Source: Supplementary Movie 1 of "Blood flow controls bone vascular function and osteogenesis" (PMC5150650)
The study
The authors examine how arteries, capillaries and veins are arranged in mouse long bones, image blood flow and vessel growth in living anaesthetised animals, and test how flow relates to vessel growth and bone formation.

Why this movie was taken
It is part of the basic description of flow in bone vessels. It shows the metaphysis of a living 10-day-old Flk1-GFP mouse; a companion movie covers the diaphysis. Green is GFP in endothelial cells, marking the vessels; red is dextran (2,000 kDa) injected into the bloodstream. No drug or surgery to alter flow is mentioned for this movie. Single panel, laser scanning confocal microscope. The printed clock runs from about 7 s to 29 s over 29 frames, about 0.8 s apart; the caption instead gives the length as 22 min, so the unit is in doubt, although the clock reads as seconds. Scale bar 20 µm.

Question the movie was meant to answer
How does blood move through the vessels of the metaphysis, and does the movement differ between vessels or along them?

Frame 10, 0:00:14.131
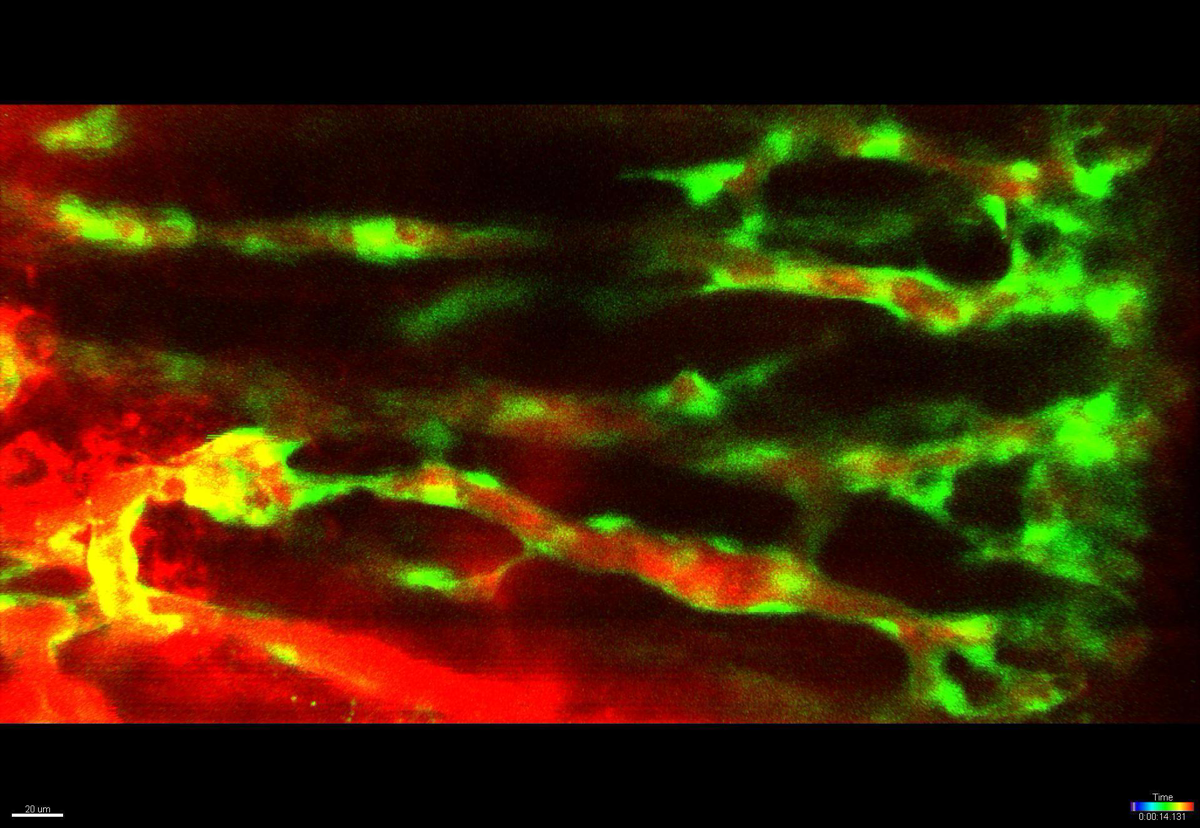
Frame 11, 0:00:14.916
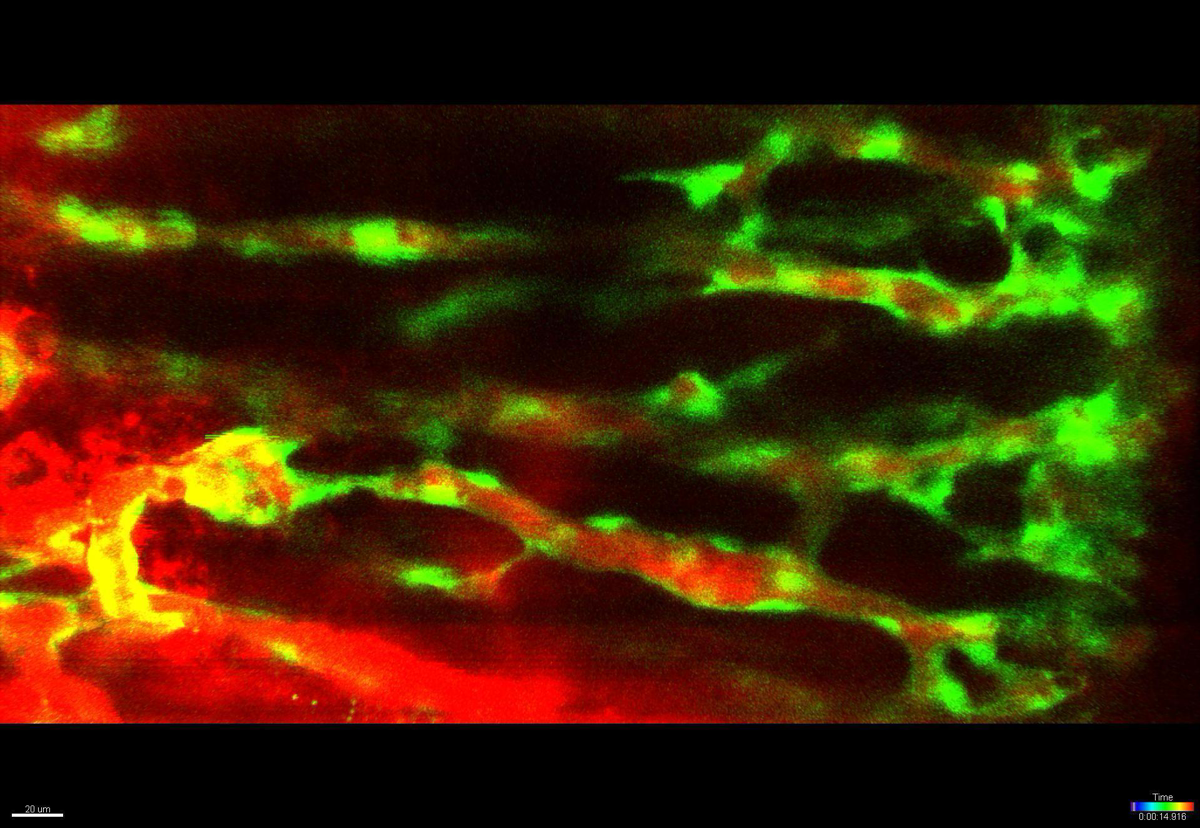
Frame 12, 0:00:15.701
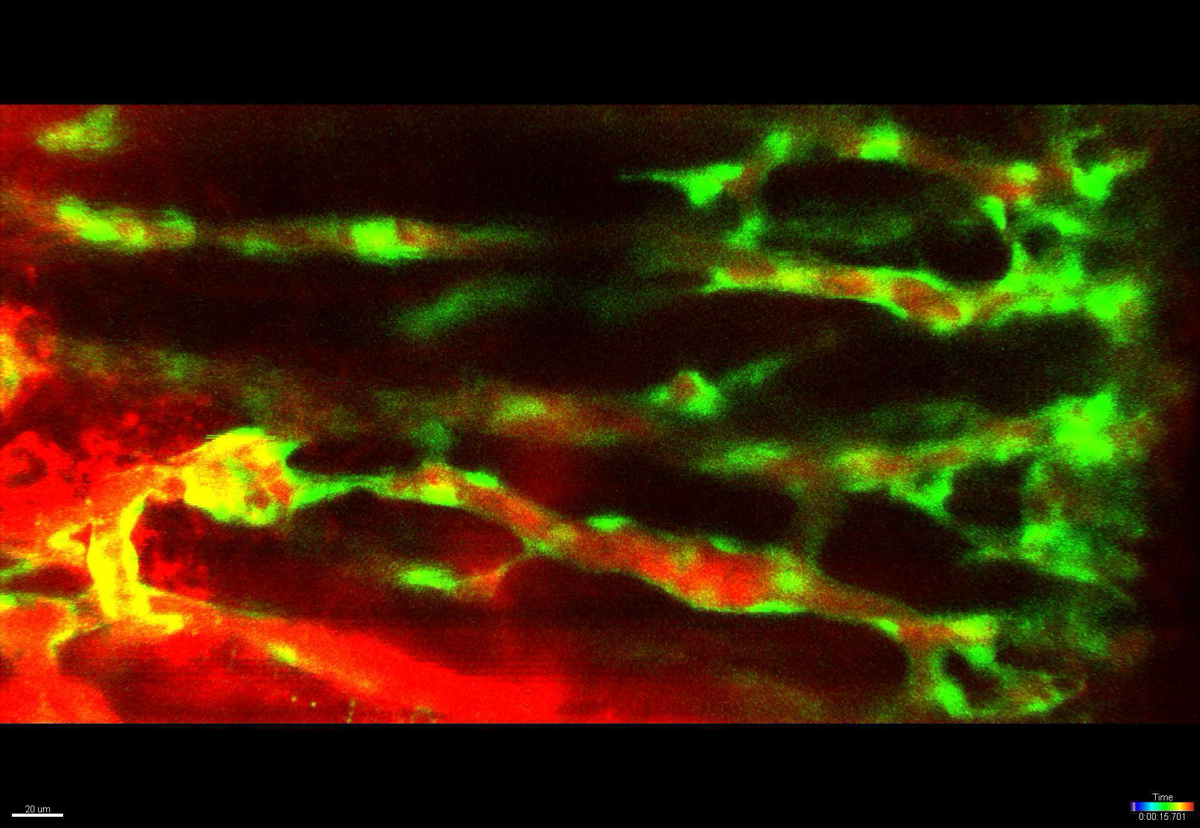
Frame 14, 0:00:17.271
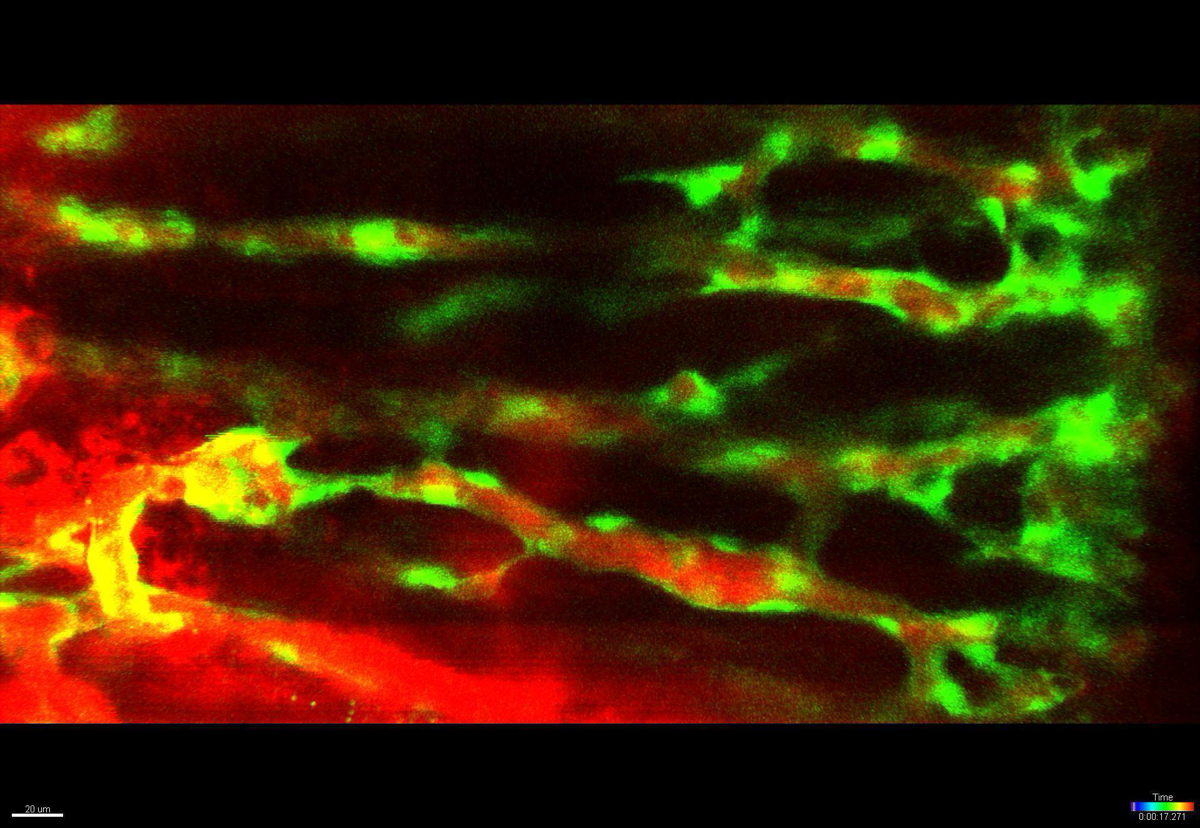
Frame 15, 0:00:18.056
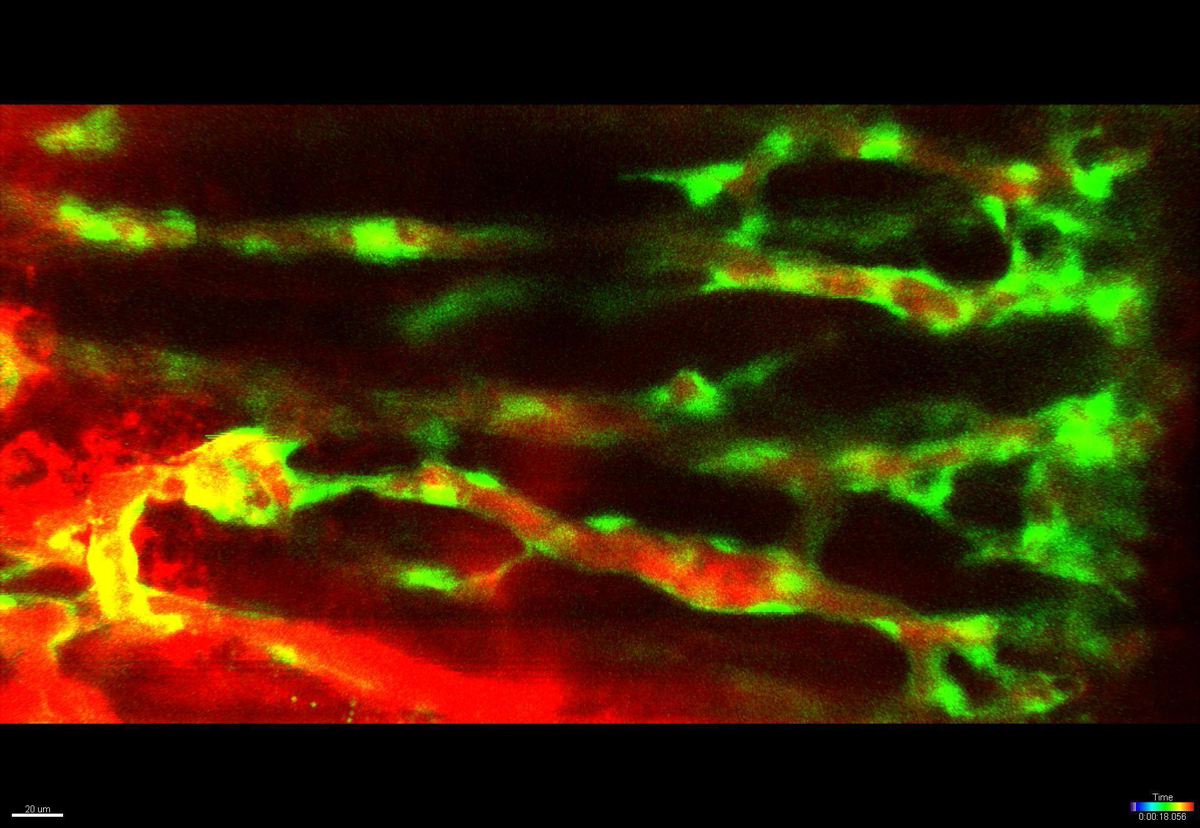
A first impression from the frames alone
Flow in a front-side capillary segment advances, stalls and reverses within about 15 s. Seen: shadows step toward the front at about 14 s, hover within about 2 µm until about 18 s, shift slightly back at 19.6–20.4 s, and one runs steadily back from 25.9 s. No calibre change is visible. Inference: this segment bridges two nodes of nearly equal pressure, so small changes in the haematocrit or resistance of neighbouring paths can flip its direction. The stall and reversal follow the arrival of a dense cell train and then sparser cells upstream, so cell traffic could drive the switch, although one sequence shows order only. Established knowledge: bridging capillaries in other networks can reverse, and endothelium senses flow direction. Unstable direction beside the front could matter for which loops persist. The early forward step and the weak mid-movie backward drift rest on few matched cells.

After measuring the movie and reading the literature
One backward blood-cell run near bone's growth front
In one capillary behind the growing vessel front of a young mouse's foot bone, one blood-cell shadow, followed through five frames, ran backward at about 10 µm per second after others had moved forward and nearly stopped, while the vessel feeding it still moved forward; why is unknown.

What could not be tested comes first: repetition (movie 2 gave no usable tracks), sampling faster than 0.785 s, pressure, and the segment's fate. The claim rests on one backward run in one segment of one animal.

Dextran fills the plasma and blood cells show as dark shadows. In the narrow continuation of the widest column, one cell-sized shadow moves away from the growth front in 5 of 5 frames, 25-29, at 10.6 µm/s. An automatic search of the whole movie picks this run as the best backward track, and none of 150 frame shuffles equals it. The same analysis finds forward motion and no credible backward track in the wide column upstream. So the two connected vessels disagree.

The earlier phases are weaker. A forward step covers only three frames (p = 0.048 uncorrected). The stall lasts about 4 s but is not strict: positions jump in a frame with tissue motion, and the automatic search can read a slow forward creep instead. The mid-movie backward drift fails its test.

Undersampling is the main rival. It needs a fresh cell in every frame. During the run the cross branch held none in 5 frames, although 36-40 of 40 injected shadows were detected there, and the wide column had one in only 2 of 5. Supply from outside the focal plane remains possible. Tissue jogs are at most 1.65 px against 78 px of travel.

A nearly balanced bridge between two nodes is the simplest explanation, but it is inferred. My first idea, drainage through the cross branch, was not supported: cells are seen at its mouth but rarely inside. Cell cover upstream falls before the run, yet one sequence cannot show cause.

The source paper does not report this. Fig. 1, Fig. 7 and Supplementary Fig. 1 show one-way flow, mean speeds and mean shear. Motion here is tens of times slower than reported, so dissection and anaesthesia may have made the region atypical. Two-way flow in slow segments is known: zebrafish brain segments show it before pruning (PMC3419171). What remains new is a single instance in mouse metaphyseal bone.

This is a real-looking, ordinary kind of event in a new place. Recording at 20 Hz or faster with labelled red cells and respiration, in several animals, would decide how common it is.

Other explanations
1) Undersampling, a different forward cell each frame read as one reverse cell, about 7%. For: 0.785 s frames; reported speeds are 0.18-0.98 mm/s. Against: needs a new cell each frame. The cross branch held a shadow in 0 of 5 frames 25-29 despite 36-40/40 detection of injected ones; the wide column had one in only 2 of 5, none beyond x = 714 in that search, and an earlier map one at x = 769. In the narrow segment 40/40 injected shadows were detected, so a hidden close-packed train is unlikely. Supply from outside the focal plane is not excluded.
2) Noise or chance linkage, about 3%: 0 of 150 shuffles.
3) Tissue motion, about 7% as whole cause. For: the pair jumps back in jog frame 11. Against: jogs at most 1.65 px versus 78 px of travel. Breathing-linked pressure as trigger is untested.
4) Crawling leukocyte, about 3%: 10 µm/s is far too fast (established knowledge); the shadow is about 4 x 5-9 µm.
5) Dissection and anaesthesia making flow abnormally slow and unstable, about 45% as contributor: 10 µm/s here against 180-980 µm/s reported. Flow would still reverse, but may not be normal physiology.

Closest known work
Nearest: PMC3419171 (Chen 2012, opened). Zebrafish midbrain segments about to be pruned often had bidirectional flow (14/20), with low, variable speed. Same: slow two-way flow in a segment of a young, remodelling network. Different: fish brain, many segments, fate known. What is left as new here: one instance in mouse metaphyseal bone, fate unknown.
PMC6750893 (opened): red cell distribution makes capillary velocities fluctuate at bifurcations; brain model plus in vivo.
PMC4401640 (title and abstract only): vascular plexus metastable at low shear.
PMC7156750 (opened) and PMC9346000 (opened): marrow imaging, no vessel-flow reversal in the passages read.
PMC5150650 (source, opened): one-way scheme.
Ten searches found no report in metaphyseal bone; coverage is limited to open papers, and a remembered paper on bone-marrow flow dynamics was not returned.

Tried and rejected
Duplicates, drift and bleaching excluded. Mid-movie backward drift failed permutation. Cross-branch drain not supported: shadows rarely seen inside it. Strict 2 µm stall not supported. Kymographs of the upper capillary, top, second and front columns gave no tracks, so reversal elsewhere is untested. Fork arm correlogram hit its search limit. Movie 2 uninformative. The wide-column tracker is weaker (p = 0.02) than its correlogram because crowding hides single cells (inference).

